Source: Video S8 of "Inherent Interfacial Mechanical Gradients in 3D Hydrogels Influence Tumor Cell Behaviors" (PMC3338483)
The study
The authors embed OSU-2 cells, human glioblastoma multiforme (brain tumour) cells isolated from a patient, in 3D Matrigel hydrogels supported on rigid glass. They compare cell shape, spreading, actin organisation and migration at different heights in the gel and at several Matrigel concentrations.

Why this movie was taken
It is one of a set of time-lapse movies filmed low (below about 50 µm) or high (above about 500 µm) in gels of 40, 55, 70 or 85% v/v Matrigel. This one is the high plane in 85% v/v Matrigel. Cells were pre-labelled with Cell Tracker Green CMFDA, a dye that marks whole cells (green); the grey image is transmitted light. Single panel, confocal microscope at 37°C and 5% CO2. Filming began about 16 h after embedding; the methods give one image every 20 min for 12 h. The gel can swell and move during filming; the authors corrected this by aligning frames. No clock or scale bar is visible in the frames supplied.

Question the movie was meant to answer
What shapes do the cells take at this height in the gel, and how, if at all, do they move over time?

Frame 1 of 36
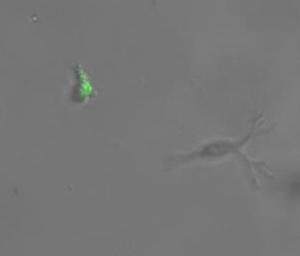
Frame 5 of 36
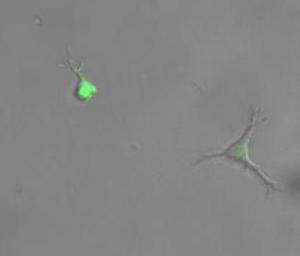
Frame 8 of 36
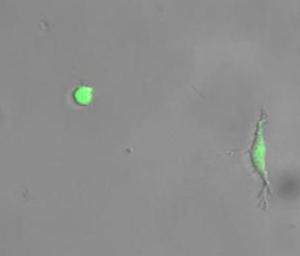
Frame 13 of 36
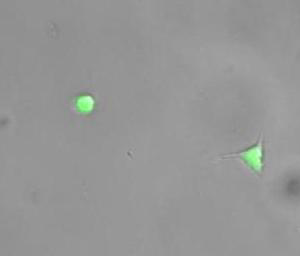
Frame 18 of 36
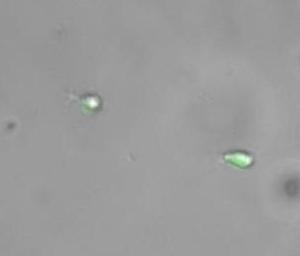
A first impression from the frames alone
The cell shuttles between sites and returns close to its original body position. Seen: the body leaves its starting place (frame 1), settles between the arms (frames 8-13), returns by frame 23 to about where it began after rough allowance for drift, then extends in frame 24 back to about where it had been in frame 13. Inference: it may be moving inside a cavity it already made, since old spaces in a dense gel are easier to enter than intact matrix. Intrinsic polarity oscillation is the main alternative. Straight net-displacement scores would call this cell almost immobile although it is active.

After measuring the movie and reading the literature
One tumour cell slides out, then back
One brain tumour cell in a soft gel moved about one body width towards its branched front, withdrew those branches, and slid back along its remaining rear thread to near its starting place, though where exactly it stopped depends on how gel drift is corrected.

No cause can be tested in this movie: it has no height, matrix or adhesion signal. What can be checked is the path of one cell, and out-and-back occurs in 1 of 7 high-plane cells I measured, once.

At frame 1 the right-hand cell has a rear arm on the left and two branched arms on the right. By frames 7-13 the body lies in the fork between the right arms, with a thin thread still running left. The right arms shorten, the body slides left along the thread, and it is round at frames 22-23. At frame 24 it extends right again, then hardly moves after frame 28.

Its centre goes from x=210 to about 254 and back to 221. Drift matters, because landmarks at different depths moved differently. Three references give an excursion of 29-43 px, about one body width, and a return to within 4-6 px near frames 19-20, then an overshoot. Direct registration puts the frame-23 body 10-22 px beyond its first position, over the base of the old rear arm. A fourth, poor reference, a defocused blob, would leave it about 17 px short. Out and back is real in the image plane; a stop at the original place is not established. The frame-24 tip reaches the earlier right-hand site, the body only part way.

Chance is not excluded. Walks with the same steps return as closely in 1-4% of runs (7% for the raw track), but 5-9% when persistence is kept, and this cell was selected. None of five cells tracked in S6 and S4 returned comparably.

My best guess is competing attachments: once the front arms let go, the body is drawn along the attachment that remains. The thread and the arm retraction are seen; tension in the thread is not. Six of seven cells were shorter at the end, but the seventh was not, this cell lengthened again after frame 23, and the other shortening cells did not return. A cavity is possible, though no wall is visible and the cell's own thread occupied the return line. An oscillator cannot be judged from one and a half half-cycles.

The paper describes short processes extending and retracting in high-plane cells, not site return, and scores path length, so the net-displacement worry does not apply. Back-and-forth movement around a central position is published in another 3D matrix (PMC9395190), and footprint-guided oscillation on 1D lines (PMC8257581). This is one new example of a known kind. Bead-corrected 3D tracking with labelled matrix would separate tether from cavity.

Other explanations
1. Re-use of a cavity or self-made track (about 0.15). For: near-collinear return into the former rear-arm site; f24 extends along the same line. Against: the cell's own thread occupies that line until about f15; no wall resolved; no matrix label; one cycle in 1 of 7 cells. Needed tests (labelled or degraded matrix, 3D tracking) cannot be run. 
2. Intrinsic polarity or contraction oscillation (about 0.12). For: back-and-forth 3D cells are published (PMC9395190). Against: about 1.5 half-cycles; 0 of 5 cells in S6 and S4 do it. Not testable at this length. 
3. Drift, alignment or focus alone (about 0.05). Against: f13-f23 the body moves left about 40-54 px relative to three references (about 29 relative to the blob), with a change of shape. But how exact the return is does depend on drift, and vertical motion is not excluded. 
4. Ordinary wandering that happens to return (about 0.13): fair null 5-9%, with a selected cell, so not excluded. 
5. Light or imaging stress as the trigger for shortening, compatible with any of the above: no unilluminated control, and the paper finds high-plane cells mostly rounded anyway.

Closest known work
Nearest: PMC9395190 (opened): single cells in 3D cell-derived matrix, some of which 'moved back and forth along a constant central position', with oscillating contraction at both ends. Same: 3D back-and-forth with two competing ends. Differs: other cells and matrix, many cells, minutes-scale force cycles. What is left as new here: one slow out-and-back by a glioblastoma cell in 85% Matrigel, following its rear thread, once. 
PMC8257581 (opened): MDCK cells on 1D fibronectin lines oscillate and turn at the edge of visited ground because of a deposited footprint. Same: return to visited places. Differs: 1D lines, epithelial, repeated, tested. 
PMC6324209 (opened): many cells in 3D are subdiffusive. Same: stay near origin. Differs: statistics, not a retraced path. 
PMC6863396 and PMC7984637 (not opened, search result only): rear retraction in 3D. Differs: rear follows front, no reversal. 
PMC3338483 (source, opened): process extension and retraction, no site return.

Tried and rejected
Tracking of the bottom-left speck and of two landmarks each in S6 and S4 became unreliable (correlation down to 0.22), so these were not used. S2 tracks merged with neighbours and S4 B jumped to a defocused blob; discarded. Green-only centroids were not used because fluorescence leaves focus. Exact return to the original site rejected: it depends on the landmark. Universal shortening rejected: 6 of 7, not 7 of 7. Shortening as a sufficient cause of return rejected: other shortening cells did not return. No calibration is supplied for S8, so distances stay in pixels. Searches found no paper on glioma cells retracing a path in Matrigel, but they cover open titles and abstracts only.

